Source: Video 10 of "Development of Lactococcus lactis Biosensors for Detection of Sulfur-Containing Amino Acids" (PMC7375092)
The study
The authors build Lactococcus lactis strains that report methionine or cysteine, and test them on pure amino acids, culture supernatants and other lactococcal strains.

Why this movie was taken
It is one of a set in which the methionine biosensor is co-cultivated with another strain. Green cells are the biosensor WTmet: constitutive GFP, auxotrophic for methionine, without the PrtP proteinase and described as lacking peptide transport, so it needs free methionine. Non-green (dark) cells are a codY deletion mutant carrying PrtP on a plasmid, able to use casein; CodY is a regulator of amino acid uptake. Medium: chemically defined, with glucose, 1% casein and 19 amino acids but no methionine, in a thin agarose layer at 30 °C. The stated mixing ratio is 1 mutant to 10 biosensor. Overlay of bright-field (grey) and GFP (green). Frame interval and scale not stated.

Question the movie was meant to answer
Does the biosensor grow beside the codY mutant without added methionine, and how does each cell type's growth compare?

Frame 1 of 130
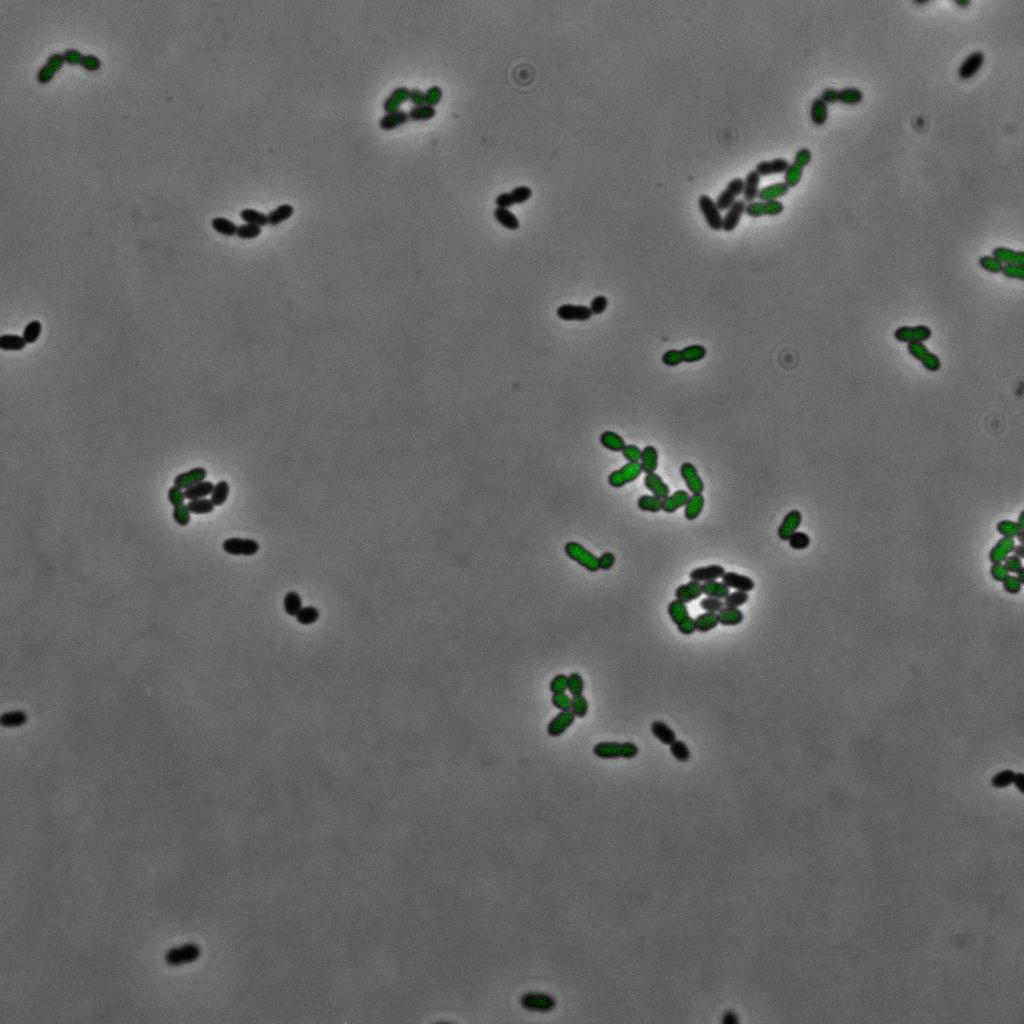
Two *Lactococcus lactis* strains share a thin agarose layer in which casein is the only substantial methionine source. The codY mutant carries PrtP, a proteinase anchored to its cell wall that cuts casein into peptides. In lactococci generally, such peptides are imported and broken down by internal peptidases, and CodY represses peptide transporters and many amino acid genes when branched-chain amino acids are plentiful, so its loss should raise peptide use (PMC7117943). CodY also represses BcaP, a permease that can carry methionine (PMC7058034), so the mutant may take up free methionine eagerly too. The biosensor can neither make methionine nor obtain it from casein or peptides, so sustained growth requires free methionine, either leaked by the mutant or released outside it. Its GFP is constitutive and marks identity; biomass, not brightness, is the methionine readout.

At the start, both strains are sparse ovococci in pairs and short chains, many constricted at midcell, as expected of cells caught in or just after division. Some biosensor cells touch mutants in mixed clusters, while others sit in pure groups several cell lengths away. Those pure groups are not free of a donor, because a molecule as small as methionine should diffuse between them within seconds to minutes. The strains are roughly equally common here, not 1:10, so local supply may be richer than the stated ratio implies. GFP varies between biosensor cells, probably through differences in expression or physiological state. One frame cannot show who is growing, and methionine carried over internally could support some early divisions.

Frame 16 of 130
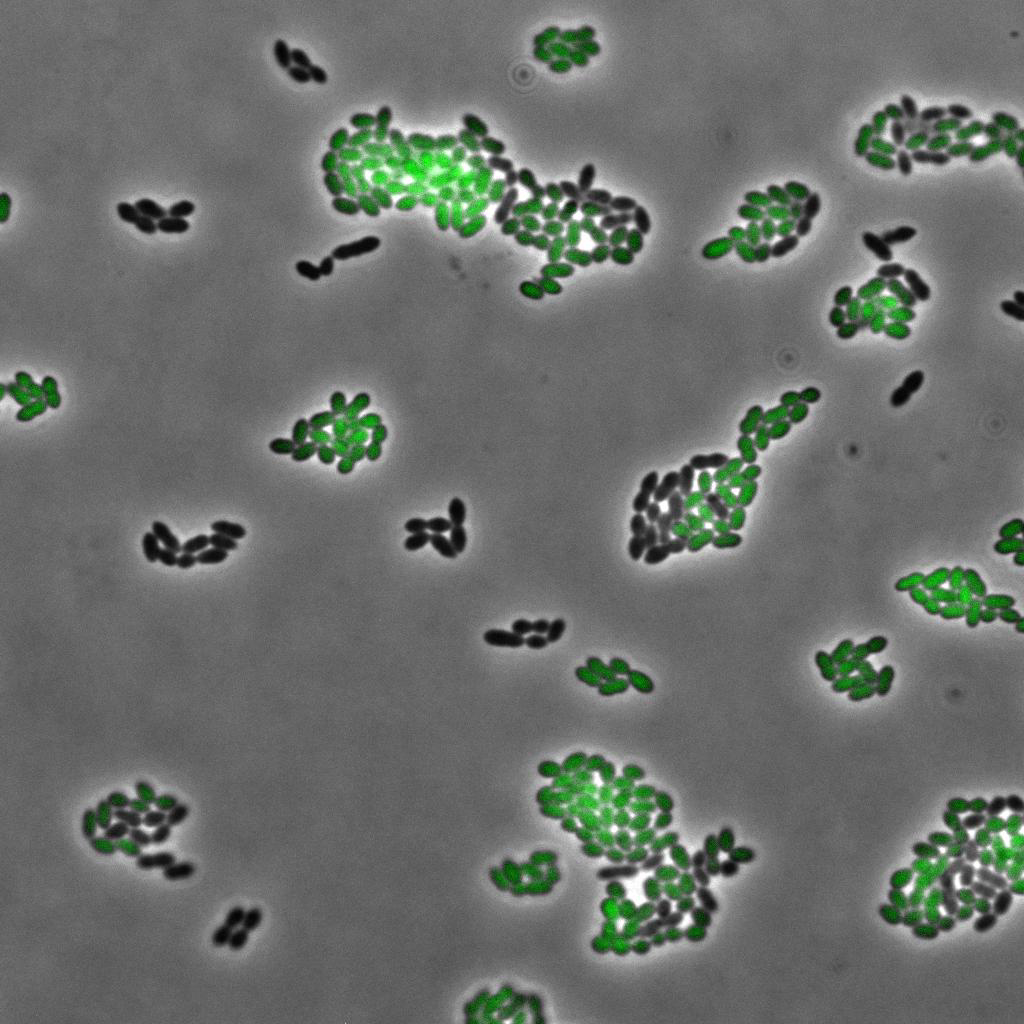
The biosensor is growing, and faster than the codY mutant. An isolated biosensor pair has become about eight cells, and a loose pure group of about a dozen has filled in to several dozen, at least two doublings. Isolated mutants lag: groups of three or four reach only about eight to ten, and one cell has barely progressed. Daughters remain together, so chains fold and pack into flat microcolonies. The field shifted early and brought in new colonies, so only individually followed groups are comparable.

Biosensors without touching mutants grow well too, so contact is not required. Methionine or its precursors may diffuse through the agarose, but internal stores or free methionine in the casein could also support these early divisions. The mutant's slower growth may reflect misregulated metabolism without CodY, the burden of PrtP, or a longer lag. GFP rises most inside crowded colonies, where protein accumulation, overlapping cells and neighbouring glow could all contribute.

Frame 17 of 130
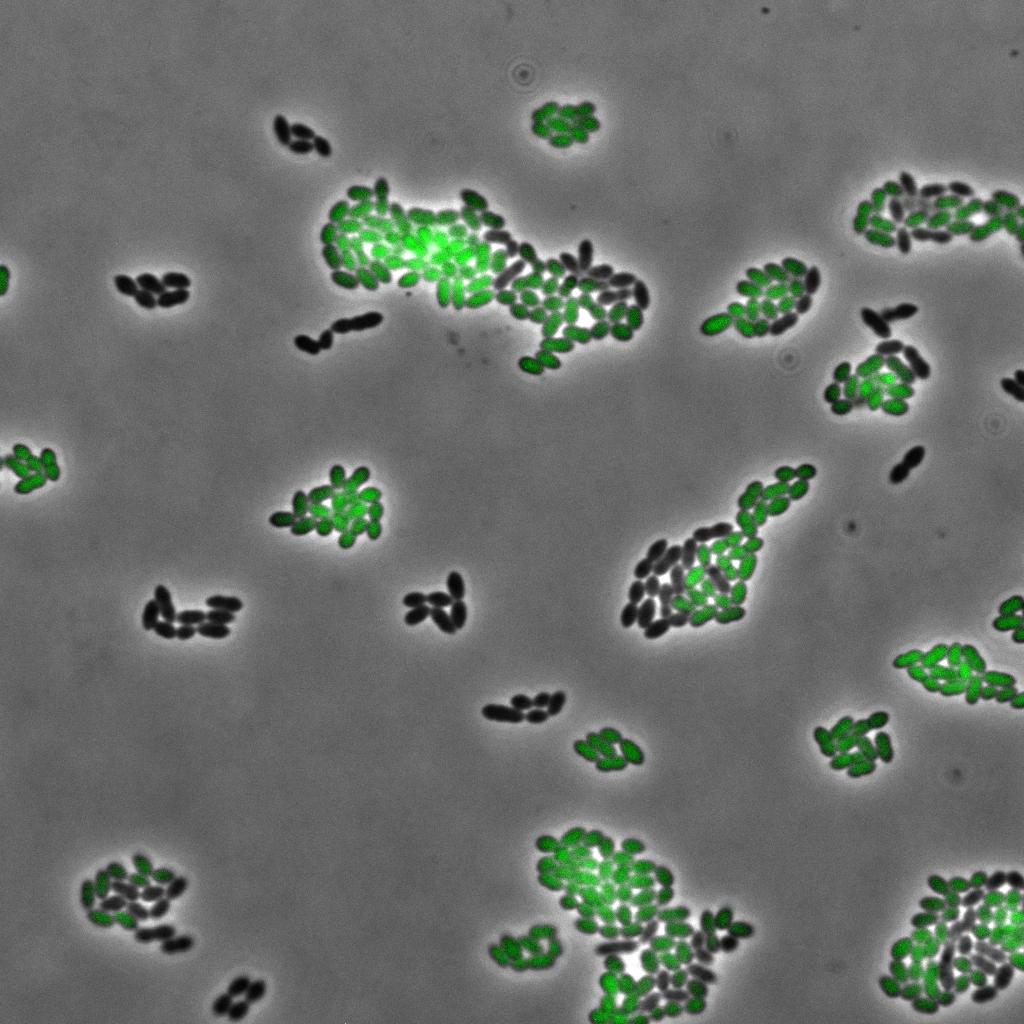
The biosensor's growth is slowing, while the codY mutant carries on at about its earlier pace. Over this single interval the pure biosensor groups add only about 2-4% in area, roughly half or less of the 7-9% per frame they were gaining two frames earlier and well below the 10% that two doublings by frame 16 imply. Isolated mutant groups gain about 4-6%, so for the first time the mutants keep up with or pass the biosensor. The whole field jumps between the two frames, and a slight change of focus could alter one such value, so a single pair only suggests the slowdown. If real, it fits a biosensor whose methionine supply is beginning to fall short, but not yet one that has run out.

Cells also resettle locally. One curved mutant chain bends more sharply, a small biosensor group opens a gap, and the mutants at the edge of a mixed colony move slightly apart. Daughters probably remain loosely attached, so small forces from growth or from the agarose can pivot them without separating the colony.

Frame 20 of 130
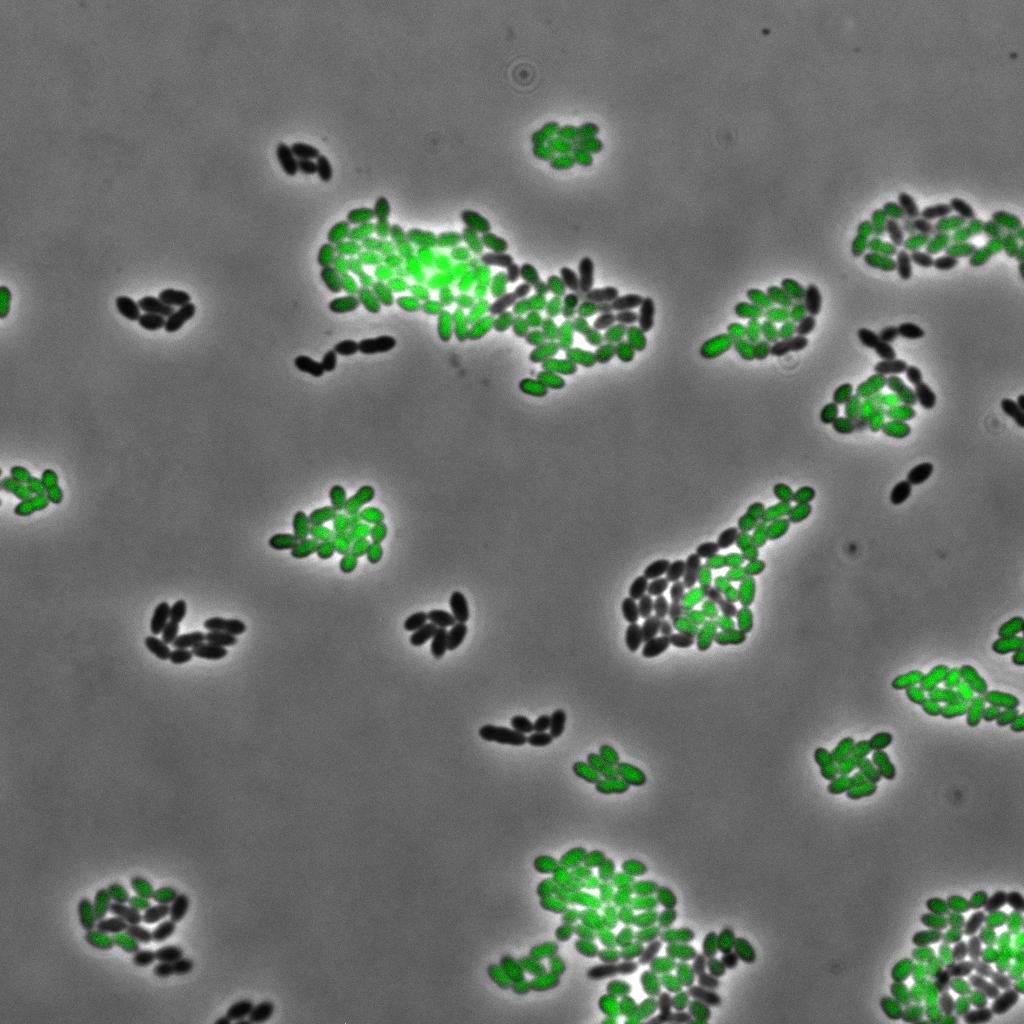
Both strains are growing, and the codY mutants have now caught up with the biosensor. An isolated mutant pair lengthens and pinches deeply at the junction between its daughters, and a free chain extends by roughly a tenth. Beside a mixed colony, the mutants above its edge resolve into about four distinct cells that pivot around their junctions. Septa were probably already forming, so some of the new cells are the separation of daughters rather than new biomass, yet the isolated mutant groups also gain about 7-10% in area.

The biosensor gains about 5-8% over the same three frames, spread across the interval and still well below its earlier pace. Pure microcolonies widen slightly and keep nearly the same cells, while a short biosensor chain at the tip of a mixed colony buckles into a cross early on, probably as its cells push against one another. A slowdown in the biosensor but not in the mutant fits waning methionine stores or limited supply better than a shared limit, although the difference over three frames is small.

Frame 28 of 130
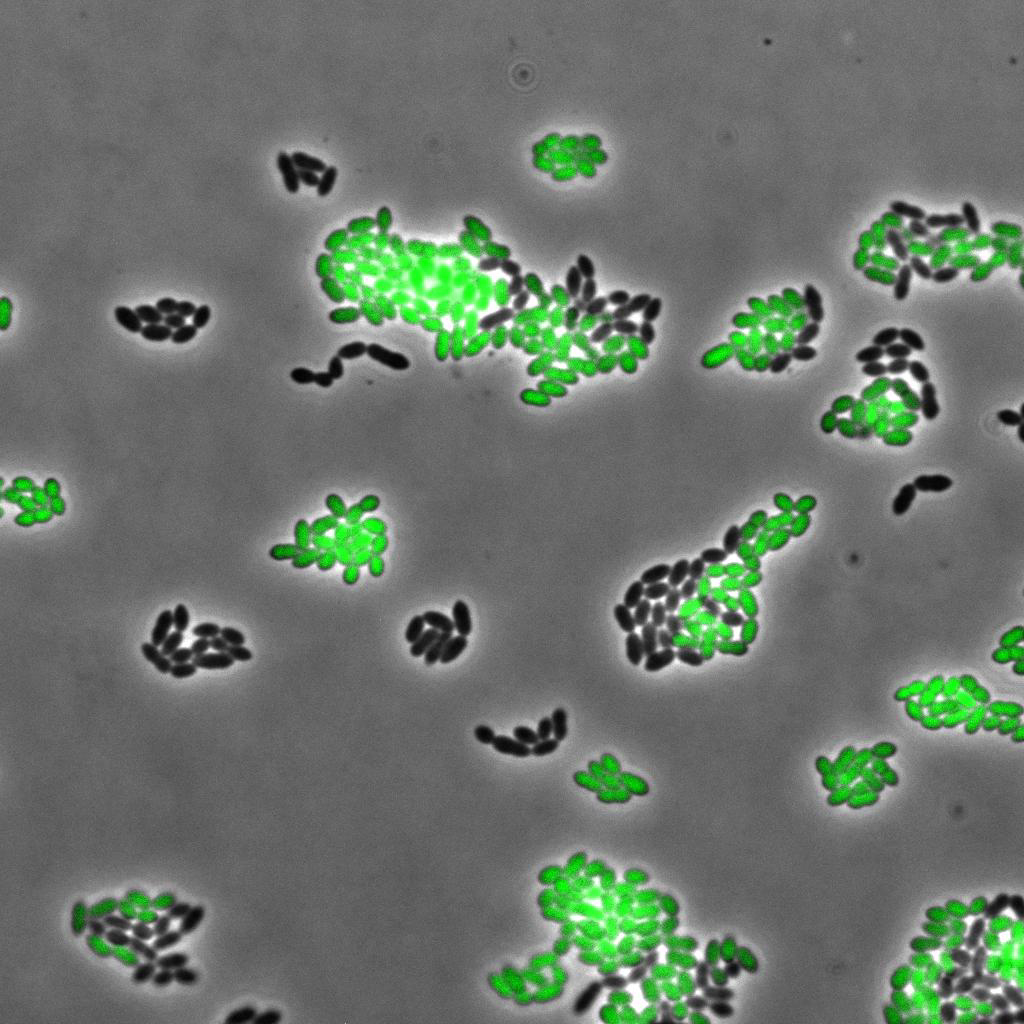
The growth order has reversed: the codY mutants keep adding biomass while the biosensor has nearly stalled. Over these eight frames isolated mutant groups gain about a fifth to a third in area, and pure biosensor colonies only about 6%. One member of the free mutant pair stretches and pinches for its next division. The free chain extends by about a fifth, and mutants beside a mixed colony fold into a double row. Because these cells grow over the same interval, uneven frame spacing cannot by itself explain the biosensor's near standstill. Pure biosensor colonies keep almost the same cells and outline, which strengthens the case that their early divisions drew on a limited methionine supply.

Biosensors touching mutants barely expand either, so neighbours are not yet supplying enough methionine for a visible recovery. The mutants probably obtain theirs from PrtP-derived peptides and retain most of it.

GFP nevertheless rises by about half in biosensors, even in small, sparse groups, while cell-free agarose stays constant. Slower dilution alone cannot raise brightness; the cells must still be making GFP or maturing what they already made, and with little growth to dilute it the protein accumulates. It is not evidence of methionine uptake.

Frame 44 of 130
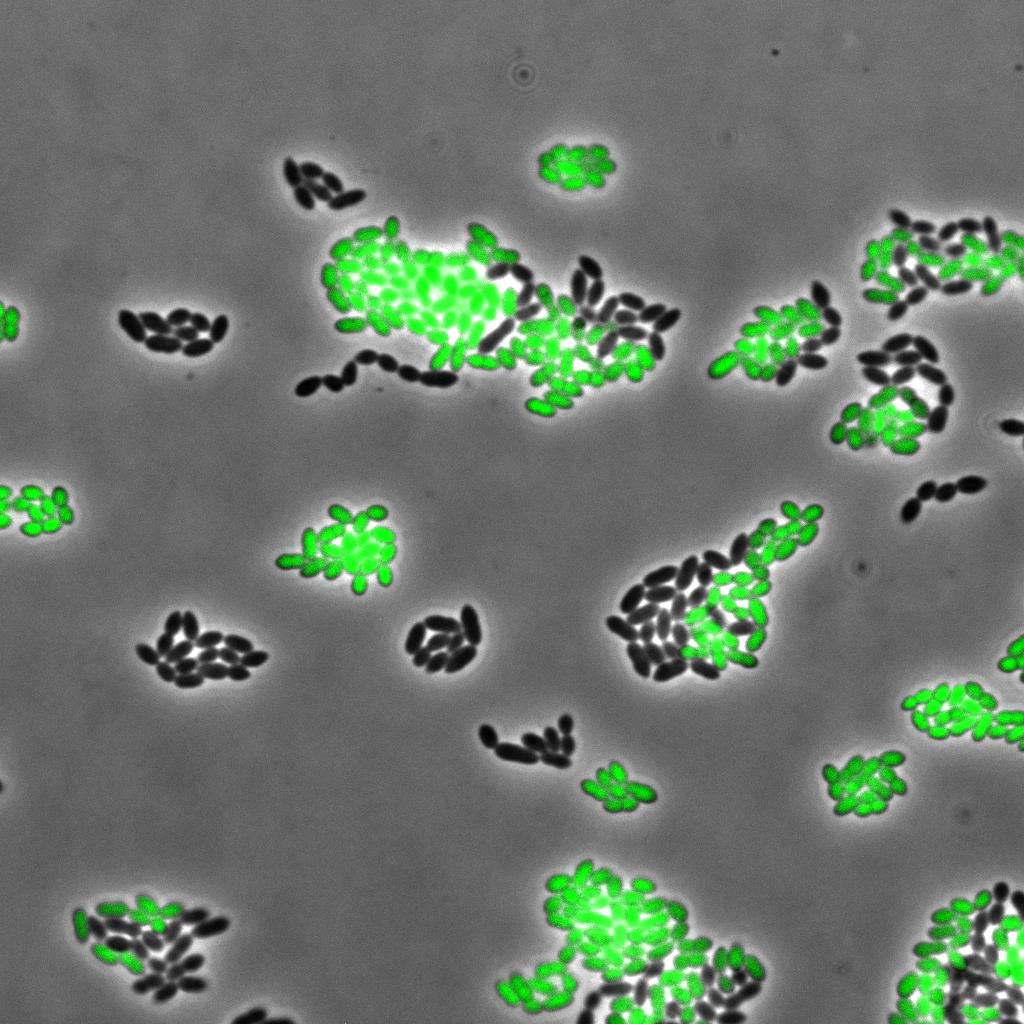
The codY mutants complete another round of division in places while the biosensor stays nearly stalled, so the gap between the strains widens. The isolated mutant pair becomes a chain of four, and the free mutant chain lengthens by about a third as new constrictions divide its longest cells. Daughters stay joined end to end, probably because septal wall is split slowly. In mixed colonies, mutants spread outward on their free side, and one arc bows away from the biosensors beneath it. Isolated mutant groups gain about 15-40% in area.

Pure biosensor colonies gain only about 2%, and those touching mutants do little better. In one small pure colony a long cell resolves into two without enlarging, so at least one division already under way is finished after growth has stopped. Because mutants grow in the same agarose, general nutrient exhaustion or acidification is unlikely; methionine limitation fits best. The mutants probably consume most PrtP-derived peptides without leaking enough methionine.

Mutant growth continues through both halves of this interval but decelerates steadily, so the mutants too may be meeting a limit of their own.

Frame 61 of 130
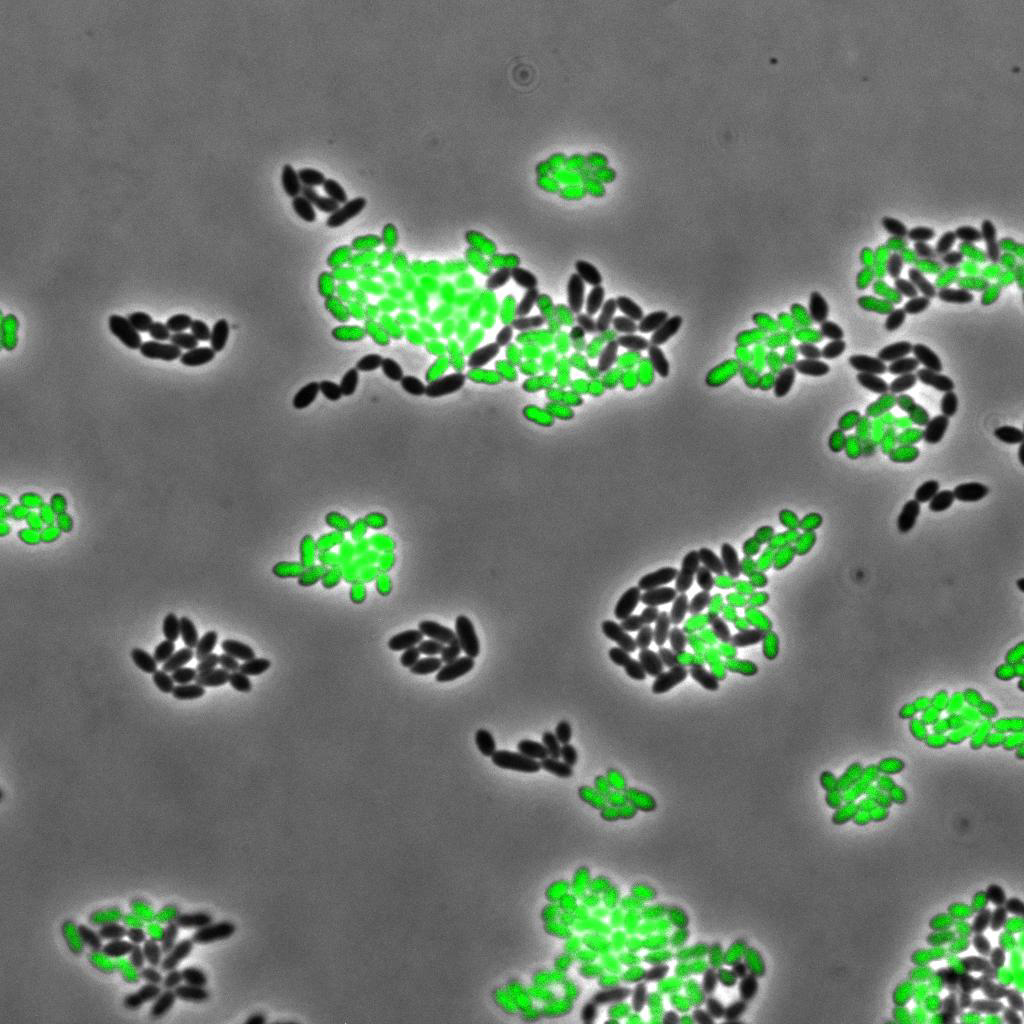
The codY mutants still grow, but more slowly than before, while the biosensor remains essentially arrested. The free four-cell mutant chain stays at four cells but adds about a fifth in area, and one of its end cells pinches for the next division. The long free chain gains a little, mainly at its enlarging terminal cell. Isolated mutant groups gain about 8-16% with few clear new divisions, so their cells are becoming longer. Their slowdown could reflect limited peptide supply or stress, so the case against general exhaustion or acidification is now weaker, though the biosensor's much earlier stall still fits methionine limitation best.

Mutant growth now shows partly as mechanical rearrangement. In one compact mutant colony an outer cell swings outward late in the interval, probably as a crowded chain buckles. In two mixed colonies, edge biosensor cells are displaced and turned, probably pushed by expanding mutants rather than growing themselves.

Pure biosensor colonies keep their cells and outlines, and neighbours touching mutants show no clear recovery. Their GFP persists, as expected of a stable protein that is scarcely diluted.

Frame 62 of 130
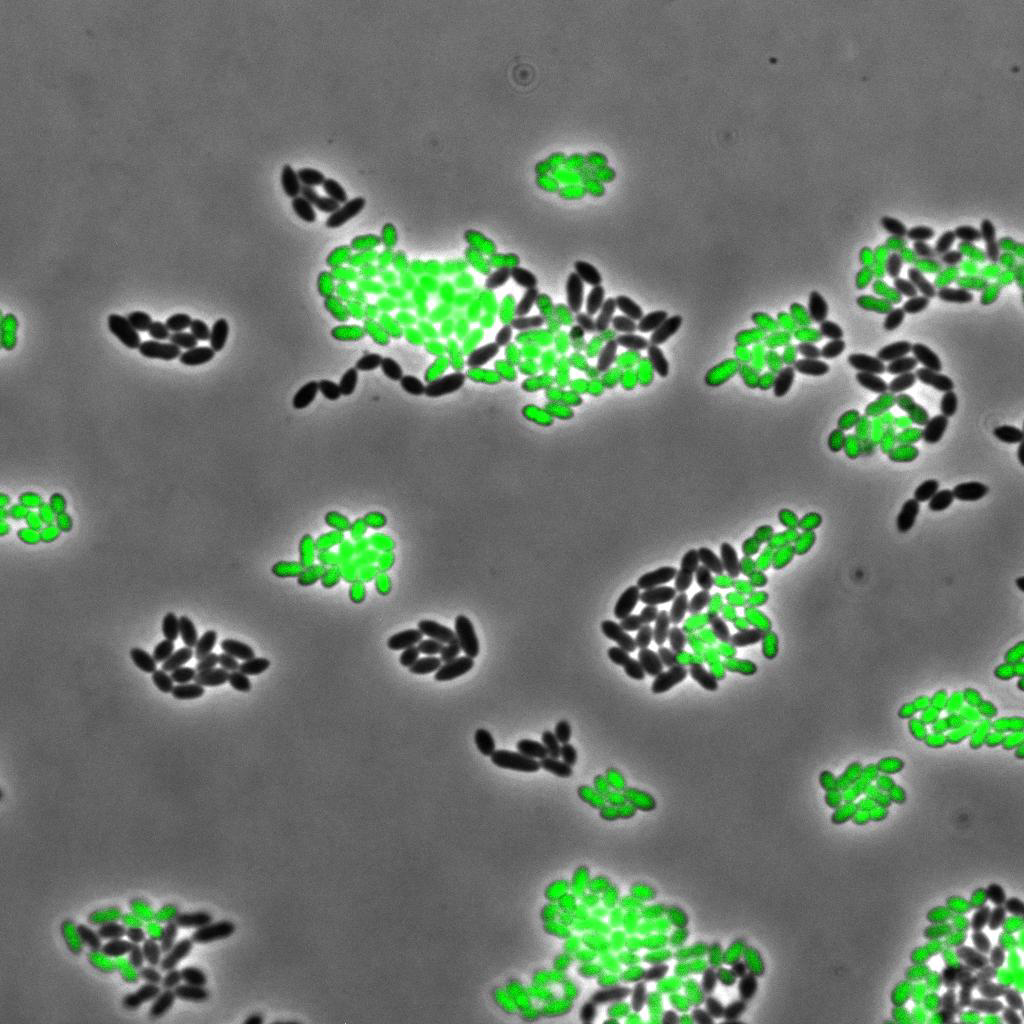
Neither strain visibly grows or divides over this single interval. The four-cell mutant chain, the long free chain and the compact mutant colonies keep the same cells, constrictions and contacts. At the mutants' recently slowed pace, one frame would add too little length to detect, so this does not show that they have stopped.

The biosensor's stall continues in pure colonies and beside mutants alike, with no sign that neighbours have begun to supply enough methionine. Its cells keep their outlines and their GFP, so they are not visibly lysing or leaking their contents. That fits growth arrest in intact cells, probably from methionine shortage, although intact shape and a stable protein cannot prove that they remain viable or could resume growth. Small differences in GFP are no larger than focus or display variation and do not indicate renewed expression.

